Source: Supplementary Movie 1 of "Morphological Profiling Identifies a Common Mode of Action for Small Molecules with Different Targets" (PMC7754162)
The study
The authors compare the morphological fingerprints of compounds in human osteosarcoma U-2OS cells, starting from the iron chelator deferoxamine. They then follow selected reference compounds by live-cell imaging to examine cell growth, division and death.

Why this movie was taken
It is the vehicle control of a set of six. U-2OS cells were given 0.3 % DMSO with no test compound; the other five movies each show one compound. Cells appear in grey in transmitted light. Propidium iodide in the medium (red) marks dead cells. Single panel, one field of 1.75 x 1.29 mm, imaged on an IncuCyte S3 every 2 h. The printed clock (days, hours, minutes) runs from 0d 0h 0m to 3d 2h 0m. Scale bar 400 µm.

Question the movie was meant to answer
How do U-2OS cells behave over about three days with vehicle alone, in terms of growth, division and cell death, as a baseline for the compound movies?

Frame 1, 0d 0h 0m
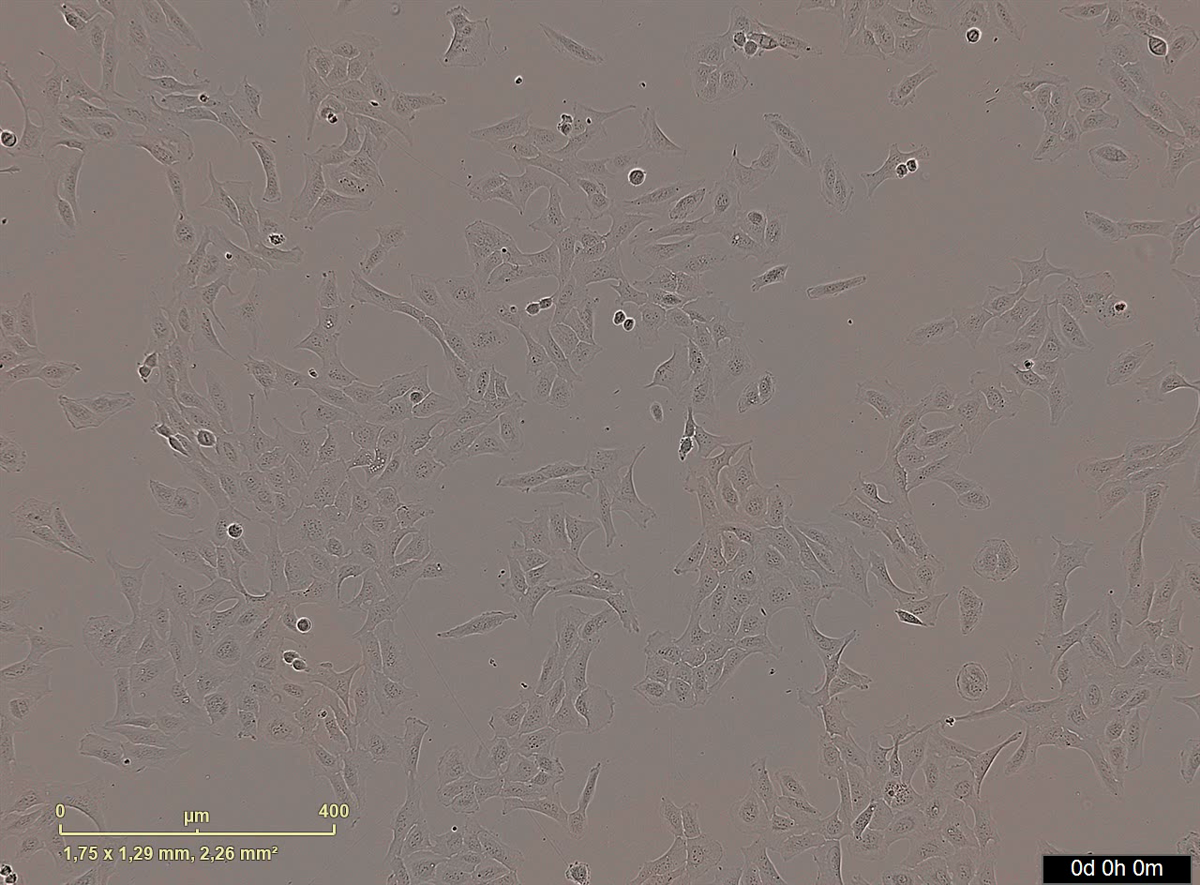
U-2OS cells are an adherent osteosarcoma line that crawls on the dish, gripping it through integrin-based adhesions and spreading by actin-driven protrusion. Before dividing, each cell loosens most of these adhesions and rounds up under cortical actomyosin tension, then splits and respreads as two daughters, a cycle that in other cultures of this line takes roughly a day or slightly more. Propidium iodide cannot cross an intact plasma membrane, so it stains nucleic acids only once a cell has lost membrane integrity; it reports late death, not its beginning. With only 0.3 % DMSO present, the movie tests how far growth, division and death proceed by themselves.

At the start the population is healthy, well attached and subconfluent. Flat polygonal or spindle-shaped cells, many with visible nucleoli, form loose islands separated by wide stretches of bare substrate, roughly 40 % of the field, so they have room to migrate and proliferate. Some are already cycling: scattered cells are round and refractile, one at the edge of an island has a dark central bar that is probably a metaphase plate, and several tight pairs look like newly separated daughters. A few small, dark, shrunken bodies are probably dead cells or fragments. None of them, nor anything else, shows propidium iodide, so this frame may simply lack the dye or its image and cannot tell how high background death is.

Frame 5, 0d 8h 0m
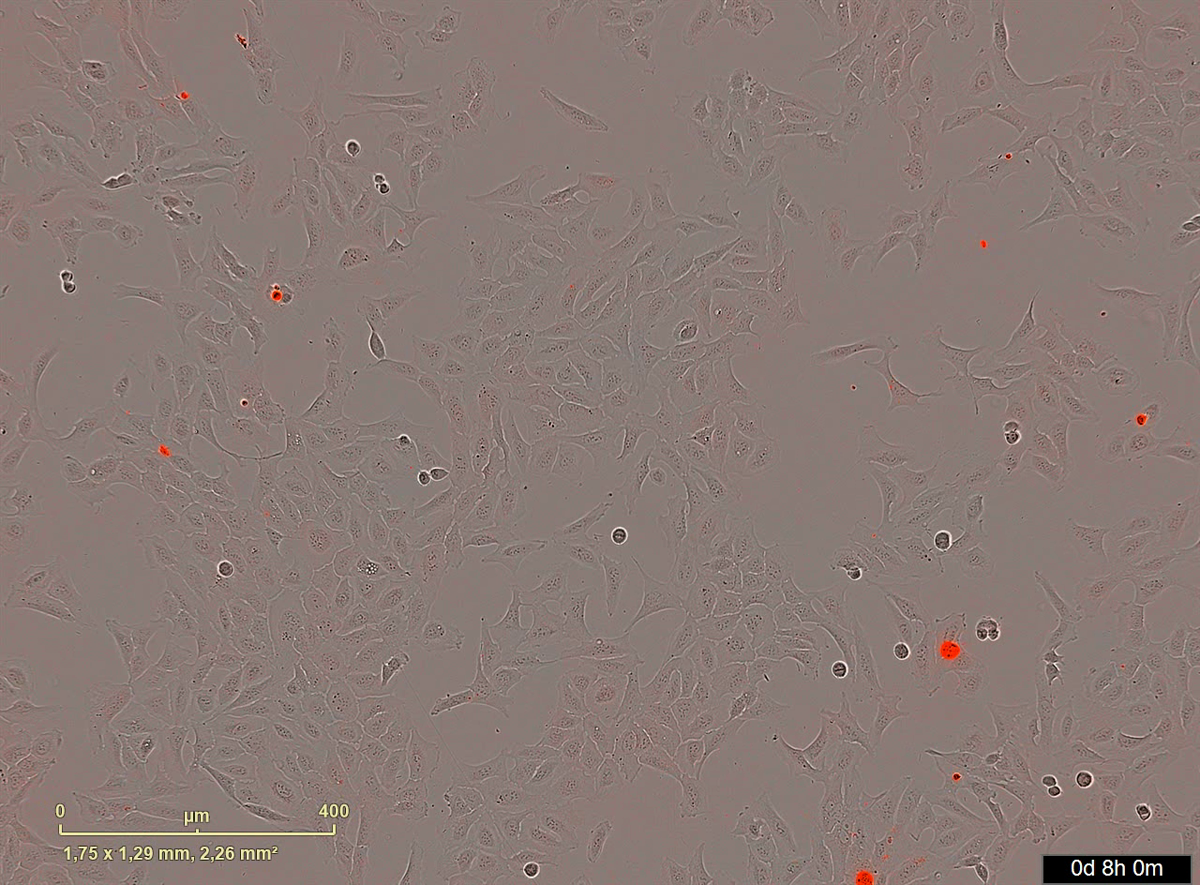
The population is cycling asynchronously. Different cells are rounded at successive time points, and earlier ones have flattened again, as expected for brief mitoses with rapid respreading. Near the right-hand gap, a cell rounded up on retraction fibres, the residual adhesive tethers that can guide respreading; two hours later a flat pair beside its position is probably its daughters. Islands look slightly fuller and remain motile.

Not every division is normal. A large flat cell, apparently binucleate, kept its place for hours and is now round with three lobes, suggesting a tripolar division. Extra centrosomes in a tetraploid cell could cause this, a known instability in cancer lines.

Propidium iodide marked about ten bodies by 2 h and has not clearly increased since. At least two of them replace cells that already looked sick at the start: a small shrunken one, and a dark, refractile spindle-shaped cell at the edge of bare substrate that has become the large, intensely stained body. That body is therefore probably a dead cell, and the missing signal at 0 h probably reflects missing dye or fluorescence acquisition rather than intact membranes.

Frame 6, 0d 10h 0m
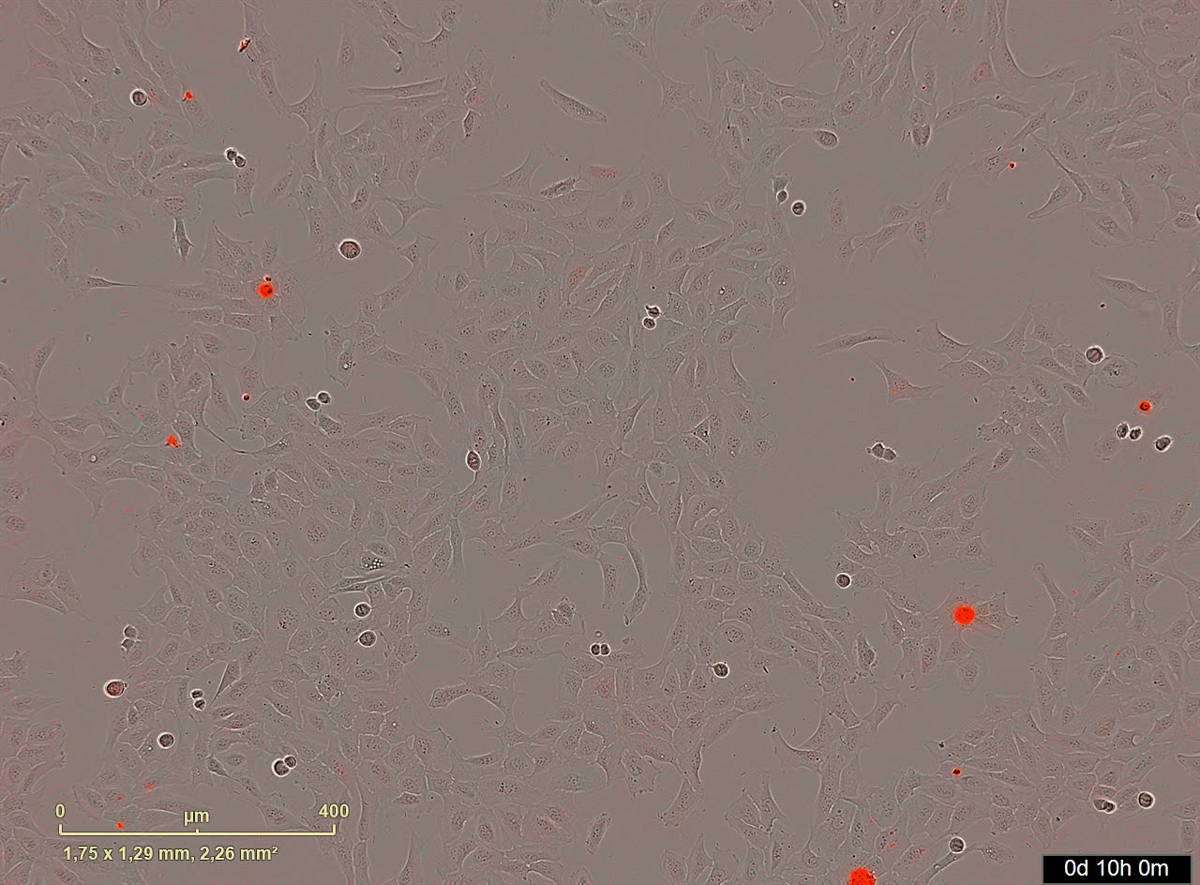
Most mitoses here are finishing within the two-hour sampling interval, so division with vehicle alone is brisk and local spreading follows quickly. Around the right-hand gap, several cells that were round at 8 h have been replaced by flat cells. The earlier tight pair has probably become neighbours with still-ruffled or blebbing edges, consistent with cortical tension relaxing as adhesions re-form. New mitoses take their place: one round cell shows a metaphase-like bar, and a fresh pair lies in the gap where there was probably a flat cell before.

The three-lobed cell is no longer round, and flat cells with broad protrusions occupy its place. It apparently exited mitosis, but I cannot count its daughters or tell whether they will survive.

Propidium iodide shows no clear rise in death. The large stained body moved about 40 µm relative to stationary debris, probably carried by crawling neighbours, while an isolated stained body vanished, probably by detaching. Stained bodies therefore undercount cumulative death.

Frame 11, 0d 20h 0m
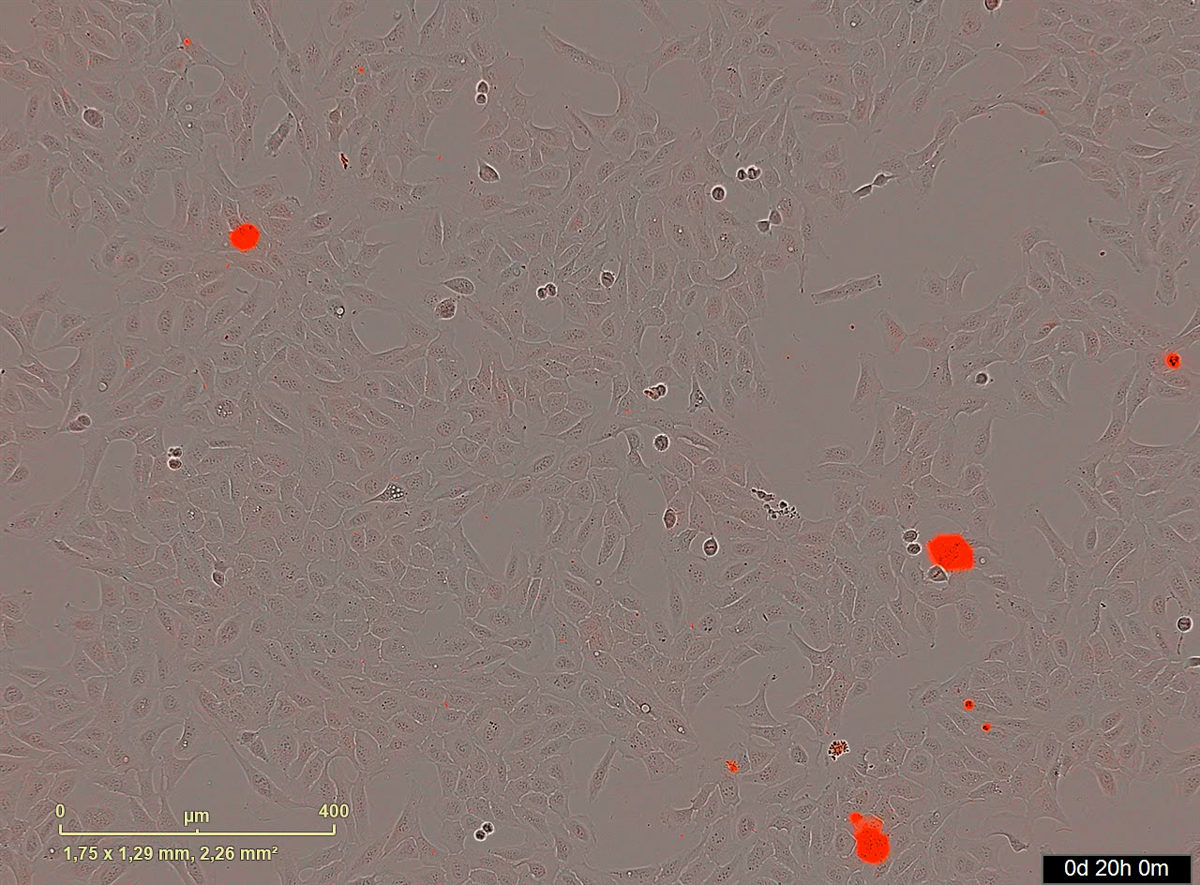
Proliferation is now turning the islands into a nearly continuous monolayer. On the left, the corridors of bare substrate have largely filled with flat polygonal cells, while the right-hand gap has narrowed but remains open. Cells keep rounding and dividing throughout, including two that show probable metaphase plates at 20 h, so crowding has not stopped the cycle.

A few cells do die. Beside the gap, small blebbing bodies at 18 h have become a cluster of dark, propidium iodide-negative fragments by 20 h. This is probably apoptosis, in which caspase-driven blebbing can precede membrane permeability. Nearer the bottom, another fragmented cell is only beginning to stain.

The large stained bodies mislead as a measure of death, because each keeps growing without new cells dying there. The one by the right-hand gap, about 32 µm wide at 10 h, reaches about 50 µm by 12 h and 65 µm by 20 h, and two others also widen. A saturated display may exaggerate this, but steady growth fits nucleic acid leaking from a corpse and spreading beyond it; dye-binding debris is not excluded. Cells round up and probably divide against this signal.

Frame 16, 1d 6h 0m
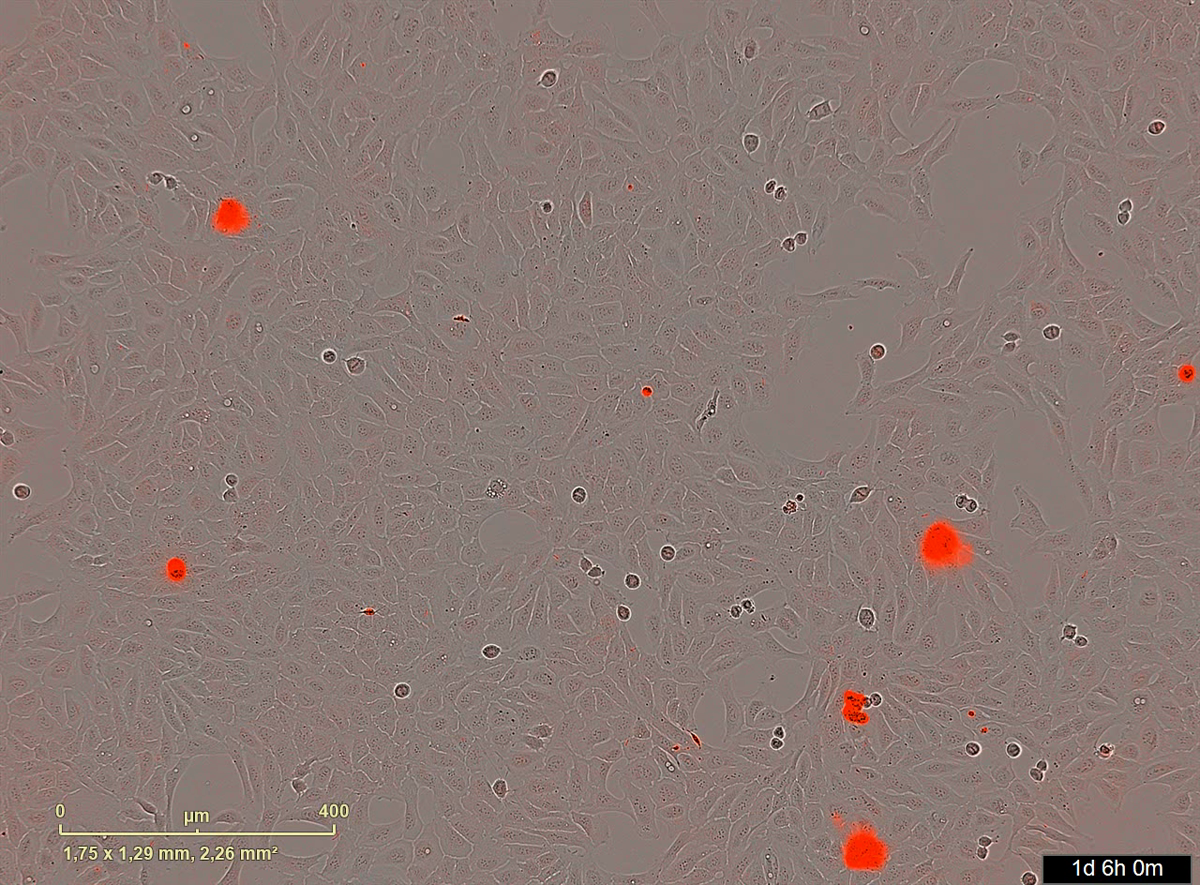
Proliferation still far outpaces death, and continued division is packing the monolayer more tightly. Roughly twice as many cells are rounded or in tight pairs as at 20 h. The larger population probably explains much of this, and the snapshot alone cannot show a faster cycle. New mitoses, some with metaphase-like bars, appear deep inside the sheet as well as near gaps, so local crowding has not imposed an evident arrest. Cells are crossing the upper part of the right-hand gap, but bare substrate remains.

A few new deaths are visible. On the left, a weakly propidium iodide-positive patch at 1d 2h is replaced by a compact, bright body at 1d 4h, then a roughly 30 µm body with a halo at 1d 6h. This is probably one cell losing membrane integrity, then releasing nucleic acid. The older large bodies have widened further, the largest to about 75 µm, and have developed feathery edges, as expected if nucleic acid is still spreading from single corpses.

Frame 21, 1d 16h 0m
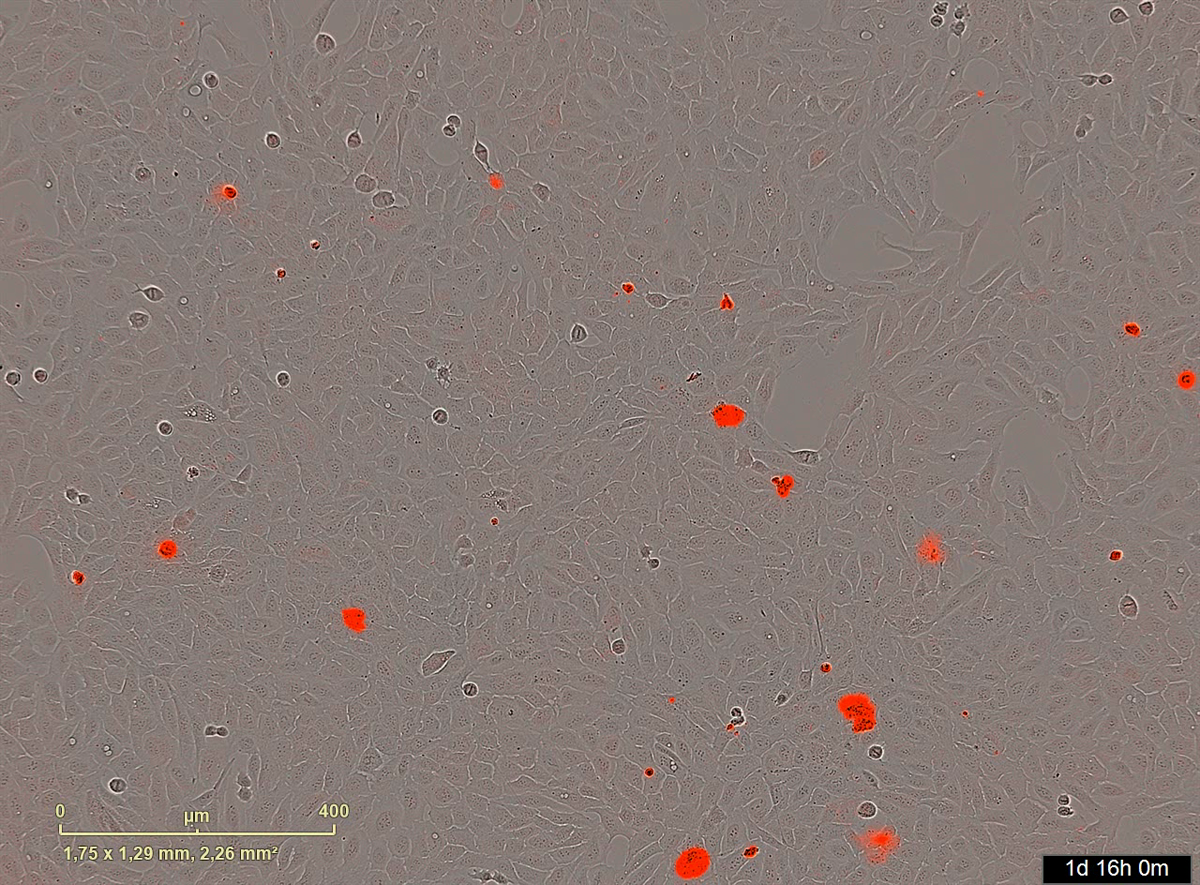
Vehicle-treated cells keep dividing while the background of death becomes more visible. The right-hand gap has shrunk to smaller openings as neighbouring cells move in, and the rest of the sheet is nearly continuous. Rounded cells and tight pairs are about as numerous as at 1d 6h; in a denser population, that could hint at a slightly lower mitotic fraction, but not at arrest.

Propidium iodide-positive bodies have roughly doubled to about twenty, still few among many hundreds of cells. Below the gap, a blebbing, largely unstained cell at 1d 6h was stained by 1d 8h, consistent with apoptosis followed by secondary membrane failure. At the gap's edge, a small stained body at 1d 10h broadened over six hours, probably as nucleic acid spread from the corpse.

Three older large bodies faded while others stayed bright, so a uniform loss of signal is unlikely. Nuclease digestion, dispersal or uptake by neighbours could explain it. Stained counts therefore miss older deaths through fading as well as detachment.

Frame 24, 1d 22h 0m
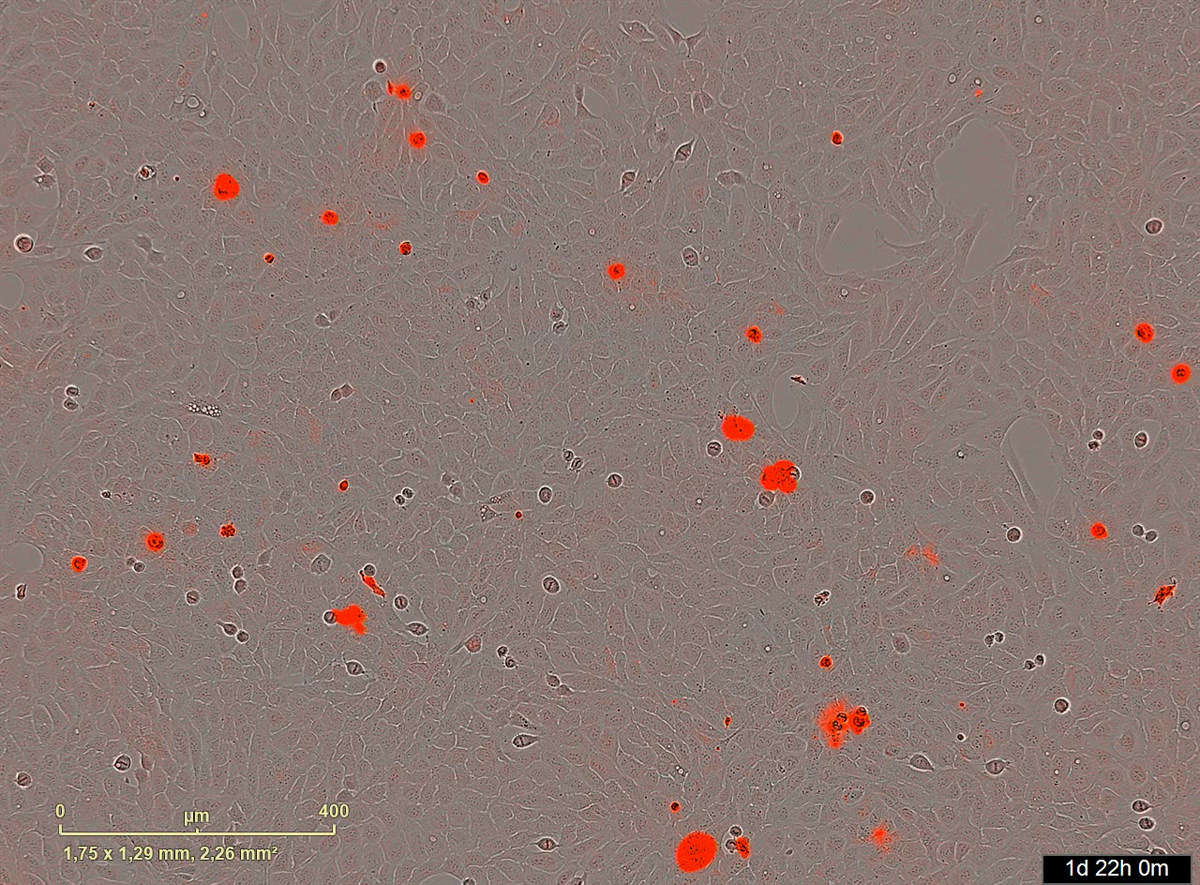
Vehicle-treated cells are still dividing into a nearly closed monolayer, while the slow loss of single cells becomes more visible. Cells have closed most of the opening beside the large stained body, leaving a sliver; the upper gaps persist. Rounded cells and pairs are at least as numerous as at 1d 16h, many with metaphase-like bars, which weakens my hint of a declining mitotic fraction.

Propidium iodide-positive bodies have risen from a little over twenty to about thirty. At the right edge, a cell round at 1d 18h is fragmented and largely unstained at 1d 20h, then stained at 1d 22h; another on the left also blebs before staining. This fits apoptosis with secondary membrane failure, here within roughly two hours.

Barred, probably mitotic cells overlap the signal of older stained bodies, so stained area overstates death: neighbours can apparently divide against corpses or leaked nucleic acid. Other old patches keep fading, so the count is also not cumulative.

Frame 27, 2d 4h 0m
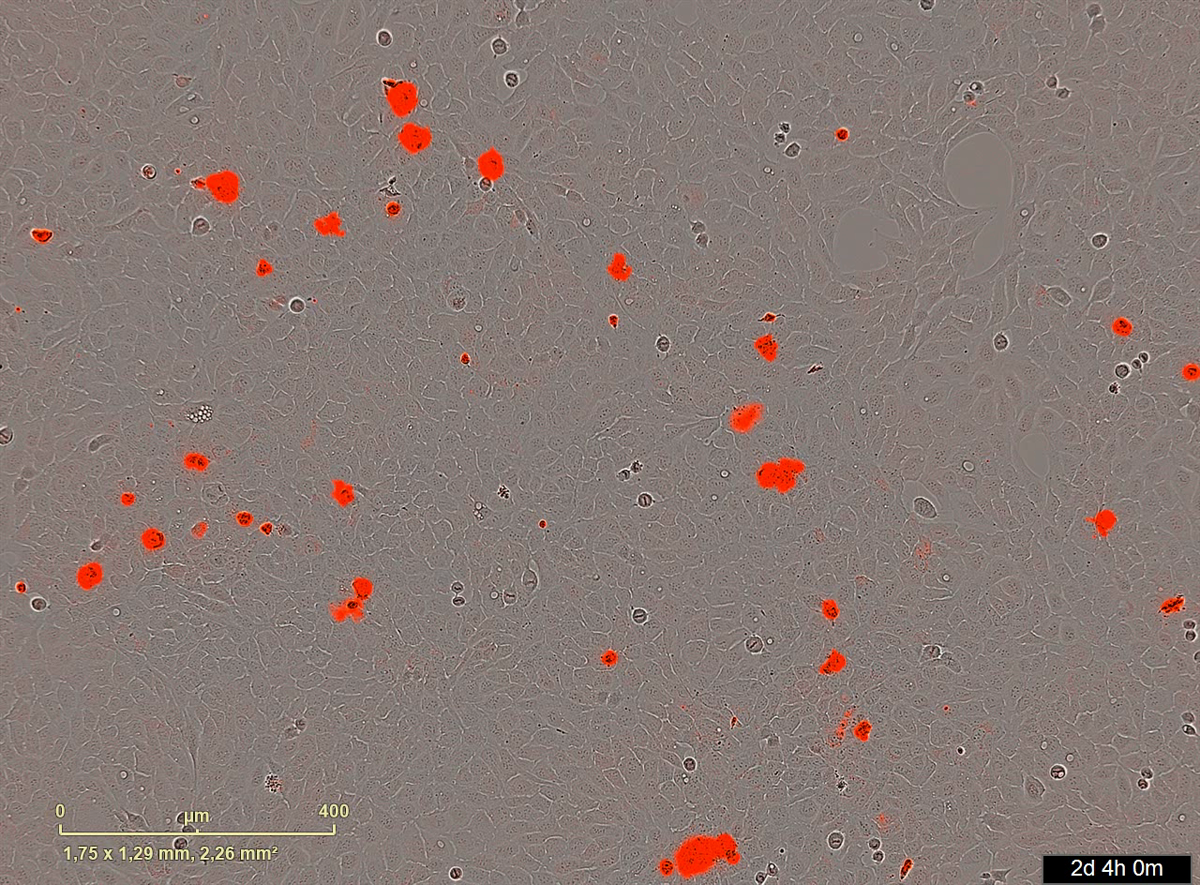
Vehicle-treated cells still divide in a crowded sheet, with no clear sign yet that crowding slows them. I count roughly 40 rounded cells or pairs, against about 50 at 1d 22h, but such counts vary this much between neighbouring frames, and metaphase-like bars persist. Cells have nearly sealed the right-hand sliver and the left-edge openings. The two upper gaps have become rounder with smooth margins, the larger about 100 µm across, suggesting contractile actin arcs there, though nothing here labels actin.

Propidium iodide-stained area grows faster than the number of dead cells. Stained bodies rise only modestly, to about 35, but several compact ones at top left had broadened by 2d 0h to 2d 2h, probably through spreading nucleic acid. New deaths repeat the earlier order: below centre, a fragmented, unstained cell at 2d 0h is partly stained at 2d 2h and fully by 2d 4h. Other fragmented cells remain unstained, so current counts miss recent deaths.

